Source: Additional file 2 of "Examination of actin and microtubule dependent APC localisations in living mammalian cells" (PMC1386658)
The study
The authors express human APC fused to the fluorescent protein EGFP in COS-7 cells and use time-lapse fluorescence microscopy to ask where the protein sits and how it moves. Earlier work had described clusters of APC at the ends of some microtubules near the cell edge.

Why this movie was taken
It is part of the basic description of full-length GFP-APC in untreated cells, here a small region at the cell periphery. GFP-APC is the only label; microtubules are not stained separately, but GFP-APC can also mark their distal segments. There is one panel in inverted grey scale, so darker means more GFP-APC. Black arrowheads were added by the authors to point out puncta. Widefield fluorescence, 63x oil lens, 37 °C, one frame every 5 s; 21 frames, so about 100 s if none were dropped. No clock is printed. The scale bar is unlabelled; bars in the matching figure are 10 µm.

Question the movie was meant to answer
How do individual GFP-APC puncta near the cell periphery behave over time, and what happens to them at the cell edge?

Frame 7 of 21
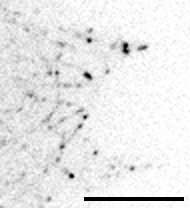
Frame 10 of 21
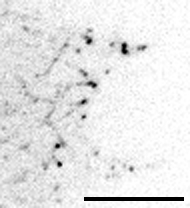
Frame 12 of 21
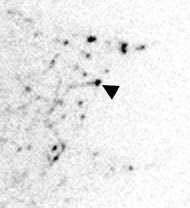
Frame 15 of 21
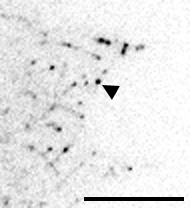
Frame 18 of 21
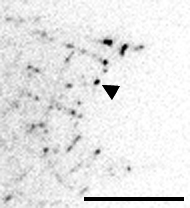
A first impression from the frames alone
A retreating APC punctum stalls at a junction and appears to be sent out again on a different track. Seen: the lower punctum retreats inward in frames 8-11 and pauses about 1 µm from a second retreating punctum in frames 11-13. From frame 14 it appears to leave outward with a track behind it. The outward heading is very different from its entry path, and from about frame 11 a faint track already runs from it toward the cell body in line with the later departure. The notes report the retreat, pause and departure separately. Together they suggest that inward-swept APC is caught by another microtubule and returned to the edge without first dissolving. That would be local recycling, distinct from rescue of the same microtubule, which should retrace the entry path. Identity through the 5 s gaps and the close pair is inferred.

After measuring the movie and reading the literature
APC dot stalls, then leaves another way
Once in one cell, a bright dot of the APC protein moved in from the cell edge, paused where faint tracks meet, and a dot then left outward at about a right angle, but without a microtubule label we cannot tell a hand-over between microtubules from regrowth of one bent microtubule, and the dot turned back before the edge.

What cannot be tested comes first: tubulin is unlabelled and frames are 5 s apart, so neither the number of microtubules nor the identity of the punctum is shown. The count is one event in one cell; none of five other movies opened showed a repeat, and two of those were too dense to judge.

APC clusters here sit near microtubule ends. The source paper already shows that they ride shrinking ends inward, pause, and go out again when the end regrows. Did one cluster come in on one filament and leave on another?

The movement is real. A bright punctum retreats about 2.6 µm in frames 8-11, pauses in frames 11-13 about 1 µm from a second punctum, and a punctum leaves in frames 14-18. Entry heading is 134.5°, exit 43.9°, about a right angle from retracing. Drift and duplicate frames do not explain it. It is not returned to the edge: it turns back after frame 18.

My first explanation was that the exit reuses the upper track seen earlier. That test failed its own null (p=0.45). A better one finds the earlier track parallel but 0.3-0.5 µm cellward, and nothing on the exit line itself in frames 1-10; a line is there in frames 11-13, before departure (p=0.037 uncorrected, a check, partly helped by the punctum and a nearby spot). This goes some way toward the first reader's view, although the cell-body part of the track is weak until frame 14. Sideways shifting of the old filament could also produce it.

Confusion between the two puncta is now less likely. A swap at frames 10-11 needs speeds the paper considers normal, but smooth linking prefers identity about 41:1, with a range of 6 to 290. The noise estimate is small and partly assumes the links, so I keep 15%.

The main alternative to hand-over is one bent microtubule. Lower and upper arcs look continuous in frames 2, 5 and 6, and APC-marked microtubules bend sharply in file 1. Shrinkage through the bend and straight regrowth would give the right angle. Against this, the one clear regrowth in file 5 retraced its path to about 7° (hand estimate).

Figure 4E-H shows this region without marking the event. Later work has APC on growing and shrinking ends, and a yeast body that persists through both; ten searches found no APC hand-over at crossings, in openly licensed papers only. I put bent regrowth and hand-over at about 30% each, swap and unrelated arrival at 15% each, other 10%. The safe statement is one APC punctum leaving a pause site at a right angle; the cause is open.

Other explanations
1. Hand-over to a second microtubule (about 30%). FOR: linking keeps identity (residuals 2.7+4.0 px against 10.6+9.6 for a swap; likelihood ratio about 41:1, range 6-290 for noise of 7-4 px); a line on the exit path appears in f11-13 before departure; a static APC spot at about (54,157) in f7-10 marks the docking site. AGAINST: one event; tubulin unlabelled; 0 of 5 repeats; the f11 cell-body track is weak.
2. Identity swap with the upper punctum at f10-11, each staying on its own track (about 15%, lowered from 35%). FOR: exit heading 43.9° against the upper punctum's reversed 42-47°; needed speeds 14.3 and 18.9 µm/min are below the paper's 21.6; a line regrows toward the lower right from f15. AGAINST: the likelihood ratio; flux mildly favours keeping identity (saturated, crowded f10); exit lies 0.3-0.5 µm off the old track, though filaments shift sideways. The ratio's noise estimate uses 13 residuals and assumes the post-pause link; residuals reach 14.4 px.
3. Inbound punctum stops or disperses and another tip arrives (about 15%). FOR: other dim tips cross in f10-13. AGAINST: a bright object of similar flux in every frame.
4. Other, including motor transport (about 10%). Outward 4-10 µm/min is far below the about 2 µm/s linked to motors. Drift, bleaching and duplicate frames are excluded.

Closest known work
PMC1386658 (opened, source): nearest known; APC-tipped shrink-pause-regrow. New here would be only the right-angle exit, once.
PMC11617872 (opened): APC often tracks both polymerising and depolymerising ends in LLC-PK1; APC-short on shrinking ends in vitro, no rescues. It cites Baumann 2022, Kita 2006 and Serre 2023 (not opened). No transfer at crossings in passages read.
PMC9859758 (opened): yeast Kar9 body persists through growth and shrinkage; minor puncta on other tips fuse with it or fade. Related merging, not redirection.
PMC4895226 (opened): kinesin-dependent APC localisation; no redirection in passages read.
PMC3573032 (abstract only): motor cargo switching at crossings, a different carrier.
PMC3260198 (abstract only): rescue at GTP islands, a possible reason for regrowth at a fixed site.

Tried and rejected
Withdrawn: my first claim that the exit follows the old upper track, based on ridge distances; the tracer searched only +-7 px and random placements gave equal distances (p=0.45). Replaced by shift-resolved contrast. Withdrawn: 35% for an identity swap, lowered after the likelihood ratio. Ray profiles with a global threshold missed tracks visible in f1-4. Brightness as identity tag: saturated. Whole-field linking: includes noise and arrowheads, not used for identity. Kymographs show both movements but cannot resolve f10-11.

